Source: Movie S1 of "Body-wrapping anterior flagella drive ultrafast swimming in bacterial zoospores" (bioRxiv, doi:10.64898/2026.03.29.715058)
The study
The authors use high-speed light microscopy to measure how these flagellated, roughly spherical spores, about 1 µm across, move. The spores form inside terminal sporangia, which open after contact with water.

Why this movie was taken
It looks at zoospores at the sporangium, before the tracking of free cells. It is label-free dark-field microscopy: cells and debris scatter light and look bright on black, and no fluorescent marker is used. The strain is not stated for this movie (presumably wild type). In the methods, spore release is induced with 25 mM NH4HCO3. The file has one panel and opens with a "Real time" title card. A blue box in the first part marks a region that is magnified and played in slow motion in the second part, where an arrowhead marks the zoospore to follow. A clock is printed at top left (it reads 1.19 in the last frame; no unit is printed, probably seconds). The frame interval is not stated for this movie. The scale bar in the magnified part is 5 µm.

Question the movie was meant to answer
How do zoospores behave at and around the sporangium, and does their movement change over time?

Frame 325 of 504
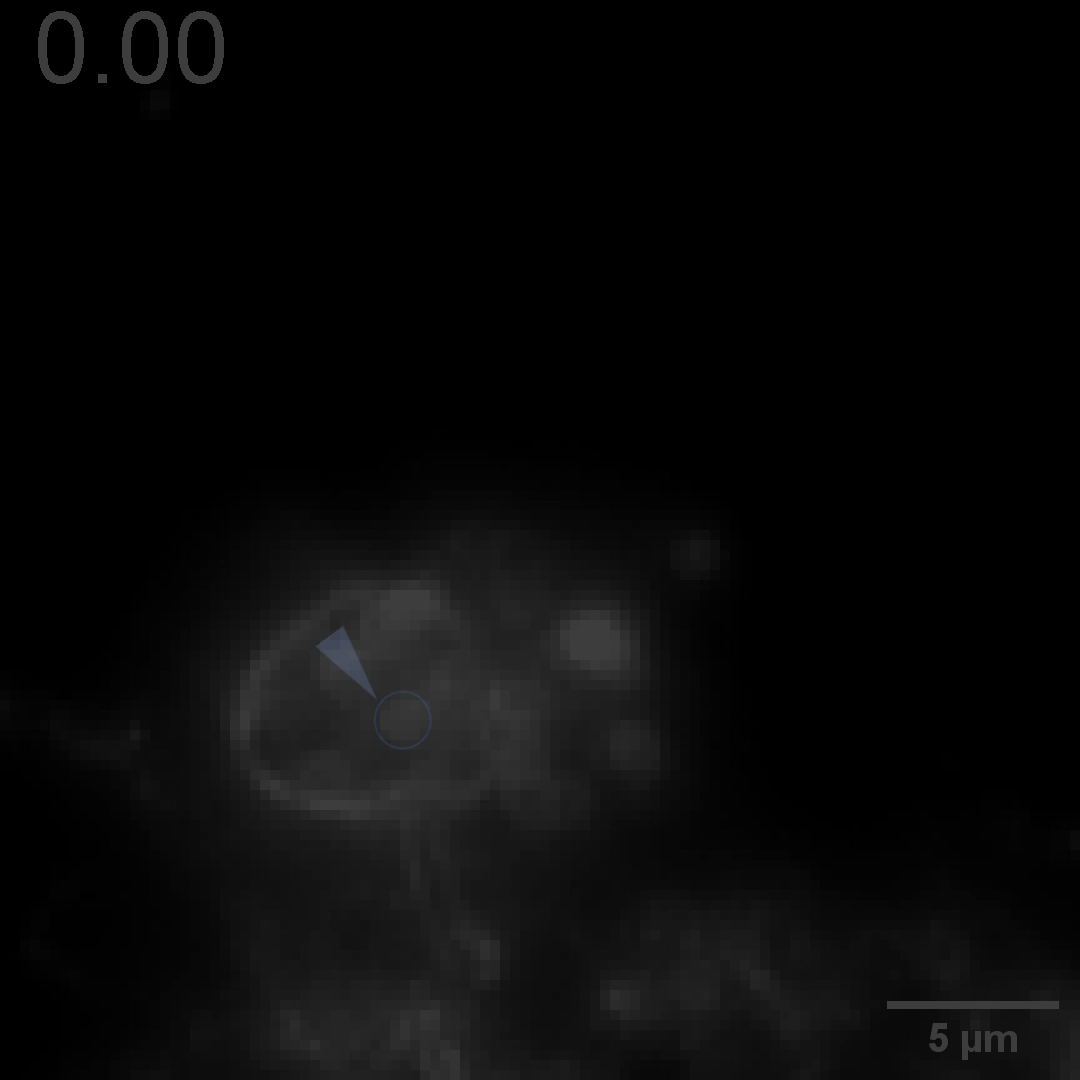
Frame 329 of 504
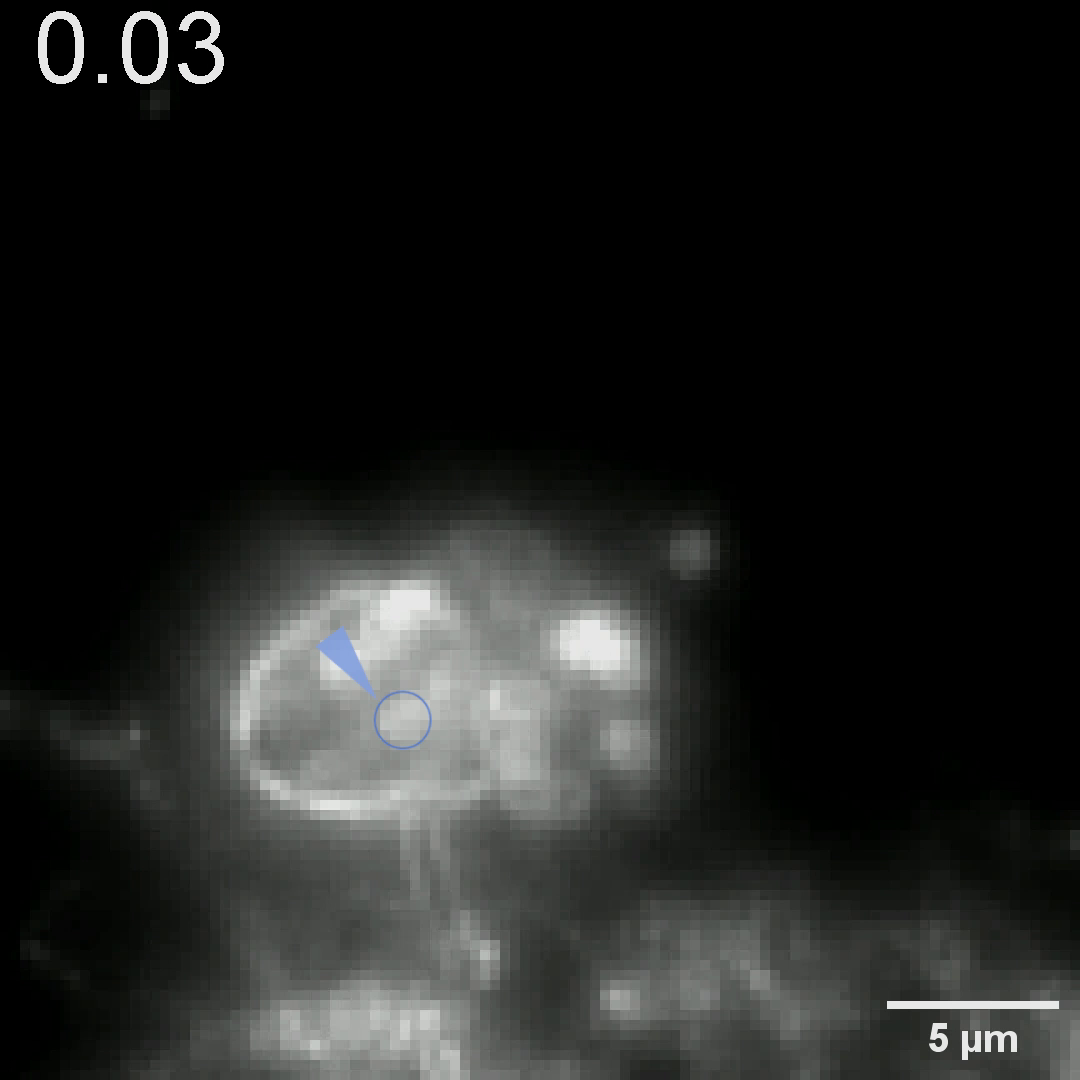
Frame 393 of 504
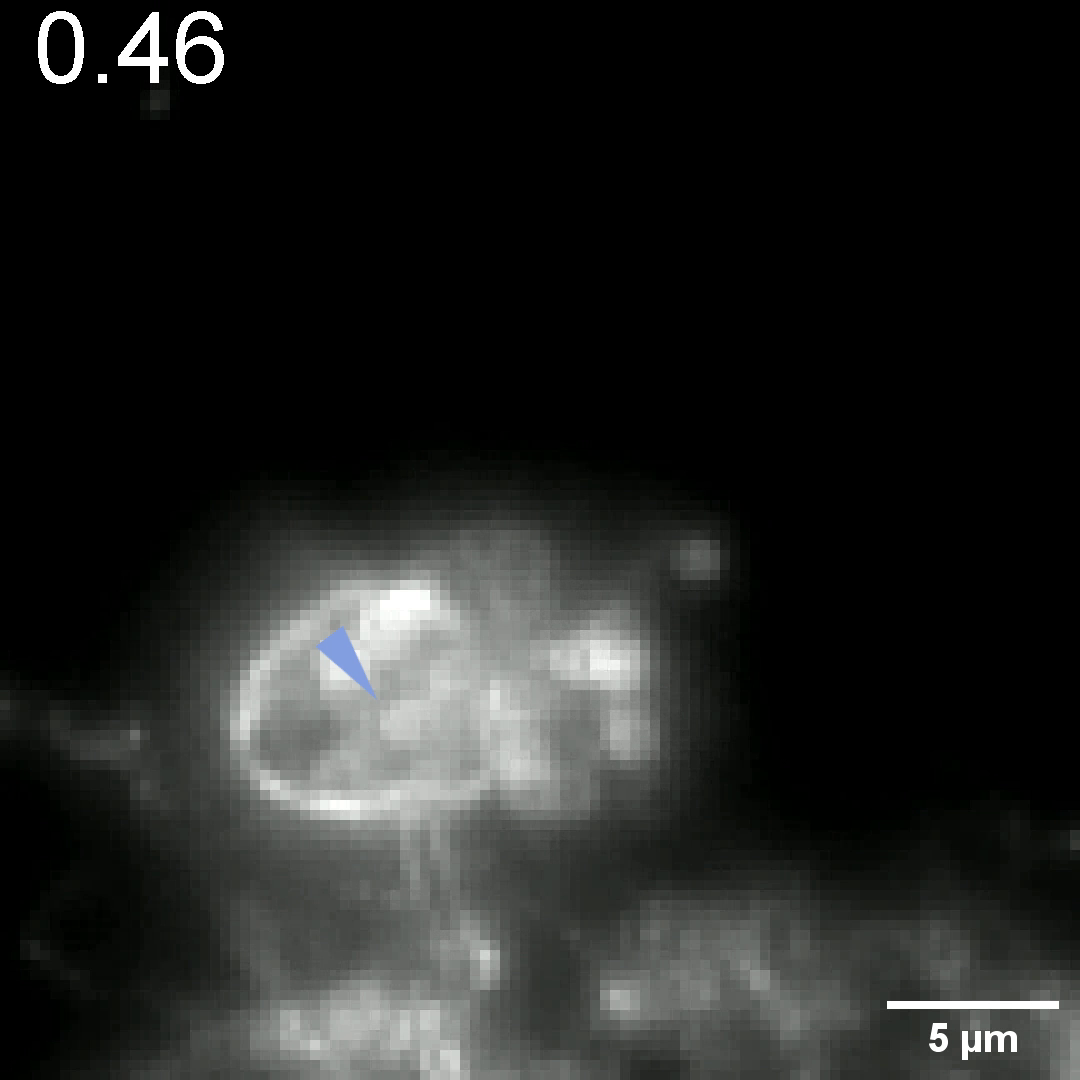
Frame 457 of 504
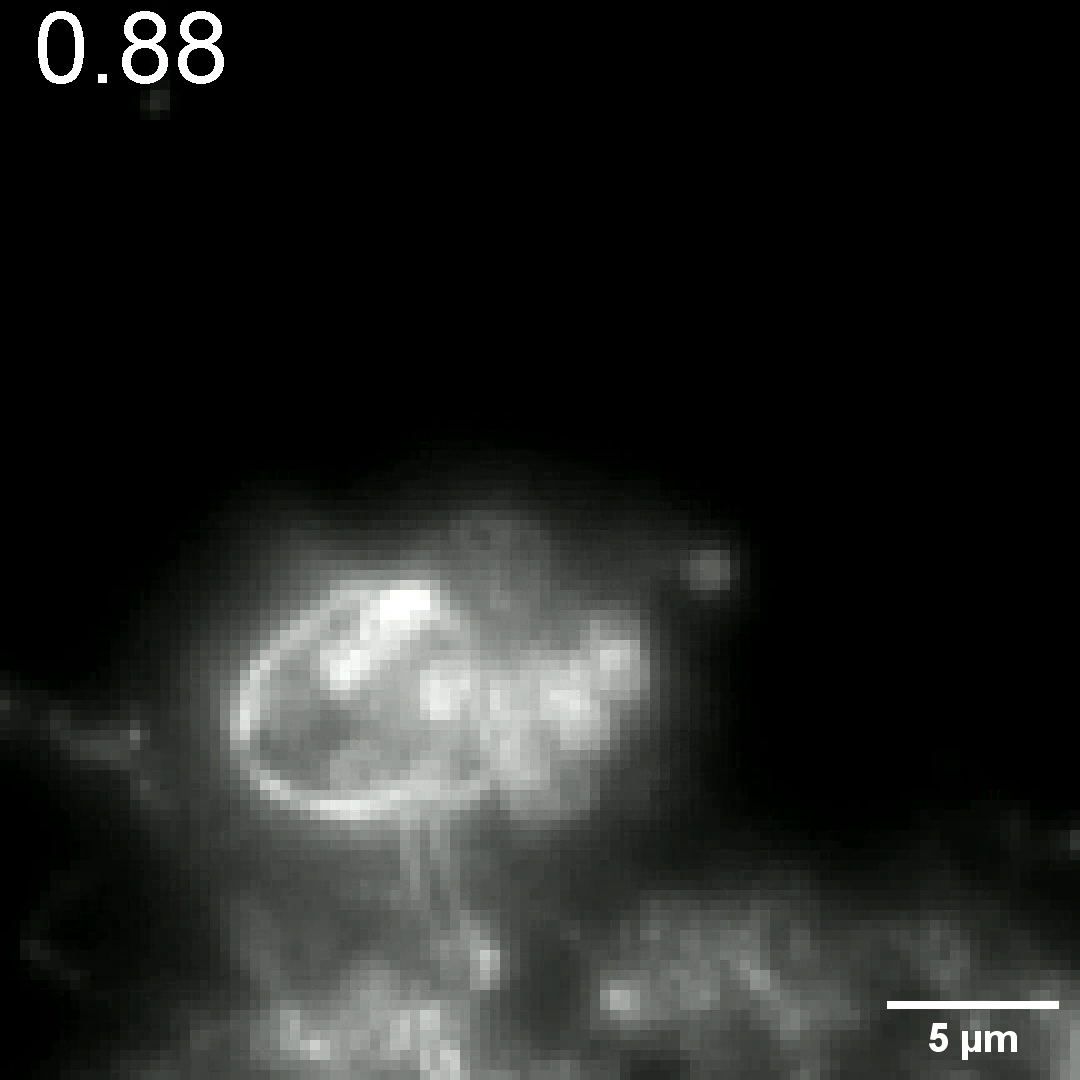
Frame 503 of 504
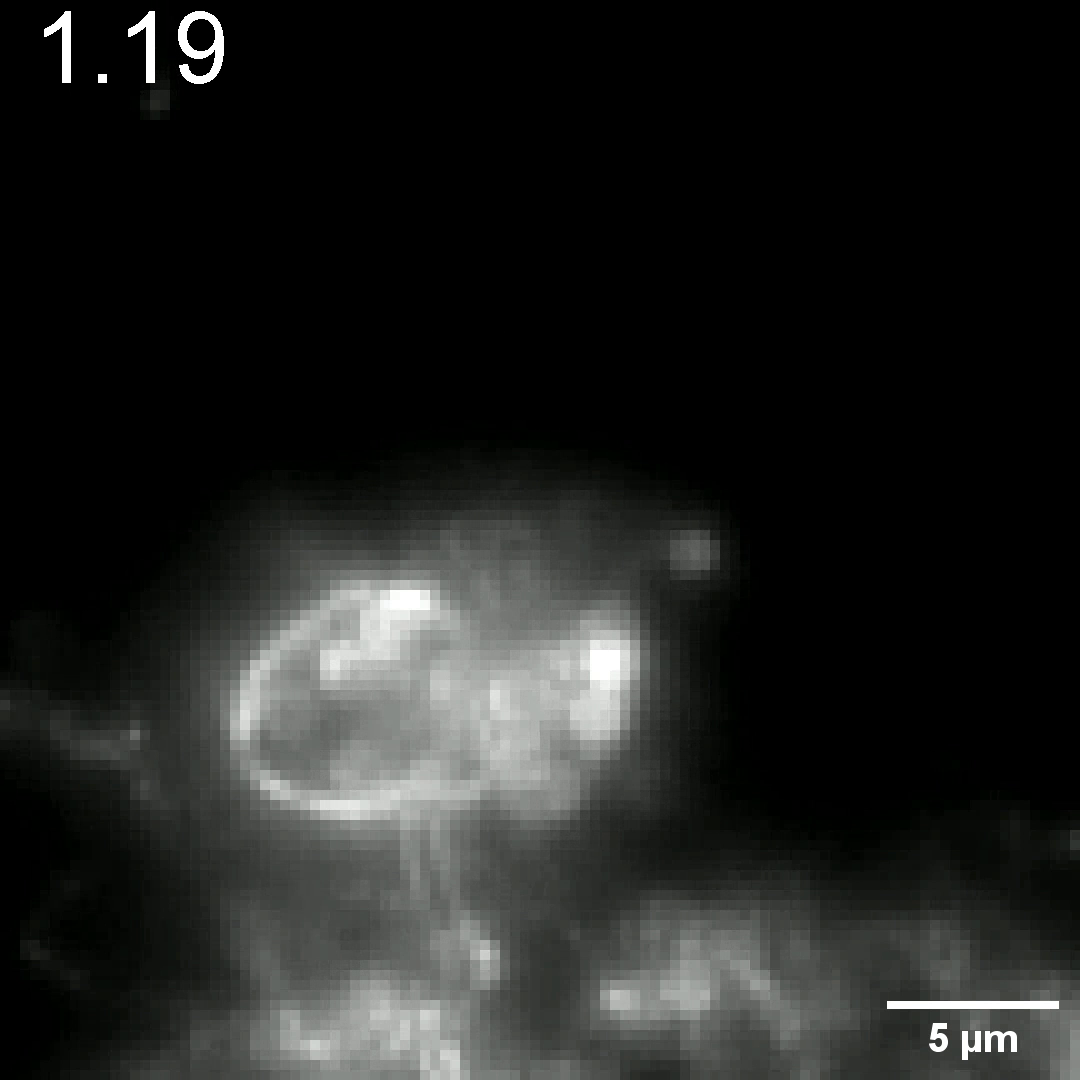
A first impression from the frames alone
The departing zoospore escapes in stages: long confinement, a short creep, a crossing at intermediate speed, then fast steady swimming. Seen: the cell stays within about 0.3 µm until 0.80 and is about 0.5 µm away by 0.83 and about 1 µm away by 0.87-0.88. It then crosses contents and margin at about 60 µm/s net and reaches about 100 µm/s outside. Established: a cell this small has almost no inertia, so simple detachment with motors at full output should give one abrupt jump. Inference: the graded rise fits either failure of several attachments or drag easing in sequence, or motors or flagella coming into action over about 0.1 s. If it is motor start-up, the movie has caught activation inside the sporangium. One image near 0.89 does not show the cell separately, and depth is hidden.

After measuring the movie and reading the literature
Spore wriggles briefly, then swims out
In the one departure filmed, a bacterial spore held inside its opened spore case shifted by about half a micrometre for roughly 0.06 seconds, reached swimming speed within a single 0.01-second frame, and crossed past its neighbours more slowly than it then swam in open liquid; the movie cannot show why, but a moving cell leaving a crowded trap is enough to explain it.

The tests that would settle this could not be run: other departures (n = 1), labelled flagella, depth, and enzyme or motor inhibition. What follows describes one zoospore of Actinoplanes missouriensis (strain not stated) leaving one opened sporangium.

Spores are packed there in a polysaccharide matrix that enzymes digest. The first reader saw a four-stage escape and proposed sequential release or motor start-up. Most of the motion is real. The magnified part samples every 10 ms at about 0.29 um per pixel. Through 0.46-0.78 the cell stays within about 0.15 um of its mean, although the earlier part, under a drawn circle, wanders to 0.26 um. It then shifts about 0.5 um by 0.83, returns to 0.14-0.32 um at 0.84, and reaches 0.5-0.8 um at 0.86. Net movement from 0.80 to 0.86 is 0.55 um, five times the largest in 25 comparable windows. The fading arrow does not explain this. The creep is real but reverses.

Fast motion begins in one frame, at about 77 um/s. The crossing is 55-59 um/s net and 73 um/s step by step, against 101 um/s outside (p = 0.03, one cell, boundary taken from the claim). I had suspected zigzag and tracking noise, but a test swimmer of constant 100 um/s, injected in the same zone, reads 95-97. The slower projected crossing therefore survives, against my first reading. It is still an ordinary speed here: nine straight free tracks have a median of 81 um/s (48-134). Later steps of 96 and 125 um/s leave open whether full speed had been reached.

An already motile cell threading past obstacles is my best guess, at 60%. A cell without inertia need jump only once if its surroundings are uniform, and these are crowded. Two rim patches flicker far more than static structures, suggesting active neighbours, but the marked site barely does. The authors report varied speed at nearly constant rotation, though Fig. 2d has a rising line. Start-up of motors, attachments failing in turn, and motion in depth all remain possible, and the cell is not separately seen at 0.89.

The paper says the cell 'immediately begins rapid swimming' and that flagella are functional at release; Figs 1, 2 and 4 do not plot this departure. Trapping followed by directed escape is known for E. coli in porous gels and Vibrio in agar. No other opened movie shows a sporangium. What is left as new is one 10-ms record of exit from a sporangium.

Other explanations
1. Motors or flagella coming into action over about 0.1 s inside the sporangium: about 15%. FOR: slow before fast; the slower crossing is not measurement error; speed still rising later. AGAINST: onset is a step within 10 ms and the early shift reverses. Not excluded.
2. Several attachments failing in sequence: about 15% as main cause. FOR: a partial shift before release. AGAINST: no repeated plateaus resolved; only about 6 frames.
3. Projection (early motion along the optical axis, or a tilted crossing): about 8% as sole cause, likely a contributor. FOR: brightness changes during the crossing; depth unmeasured. AGAINST: does not explain the lateral out-and-back shift.
4. Identity swap at 0.89-0.90: about 2%. FOR: cell not seen separately; another round object appears inside during the crossing. AGAINST: marked site empty afterwards, and the gap needs only 55 um/s.
5. Drift, duplicated frames or arrow fade as the source of the creep: not supported by the checks.

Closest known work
Nearest: PMC6502825 (opened). E. coli in 3D porous hydrogel alternate trapping in a region about 1 um wide for up to about 40 s with directed hops; labelled flagella stay bundled while trapped and escape follows a flagellar rearrangement. Same: micrometre confinement, then abrupt directed exit. Left as new: one 10-ms record of such an exit by a spherical actinomycete zoospore from its own sporangium into open liquid.
PMC13554207 (opened): V. cholerae in agar swim and stall; turning is proposed to govern escape. Same kind, different cell and medium.
PMC12691653 (opened, passages): GimA and GimB digest the A. missouriensis sporangium matrix to free spores. Same organism and event; no single-cell exit kinetics in the passages read; its Movie S1 not seen.
PMC10733313, PMC13689560, PMC13293333 (abstract openings only): genetics of sporangium opening or structure.

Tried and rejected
Arrow fade as the source of the creep: regions largely clear of it and an injection test disagree with that. Drift and repeated frames: rejected. Background choice: three backgrounds and two thresholds agree. My own reading that the slower crossing is mostly zigzag or tracking noise: came out against; a constant-speed injected swimmer reads 95-97 um/s there, not 73. Second departure: none clear. First free-swimmer tracker (24 tracks, median 62 um/s) mixed in broken and slow tracks; replaced by 9 straight tracks (median 81), a small selected sample. Could not be run: other departures, flagellar label, 3D position, enzyme or motor inhibition.

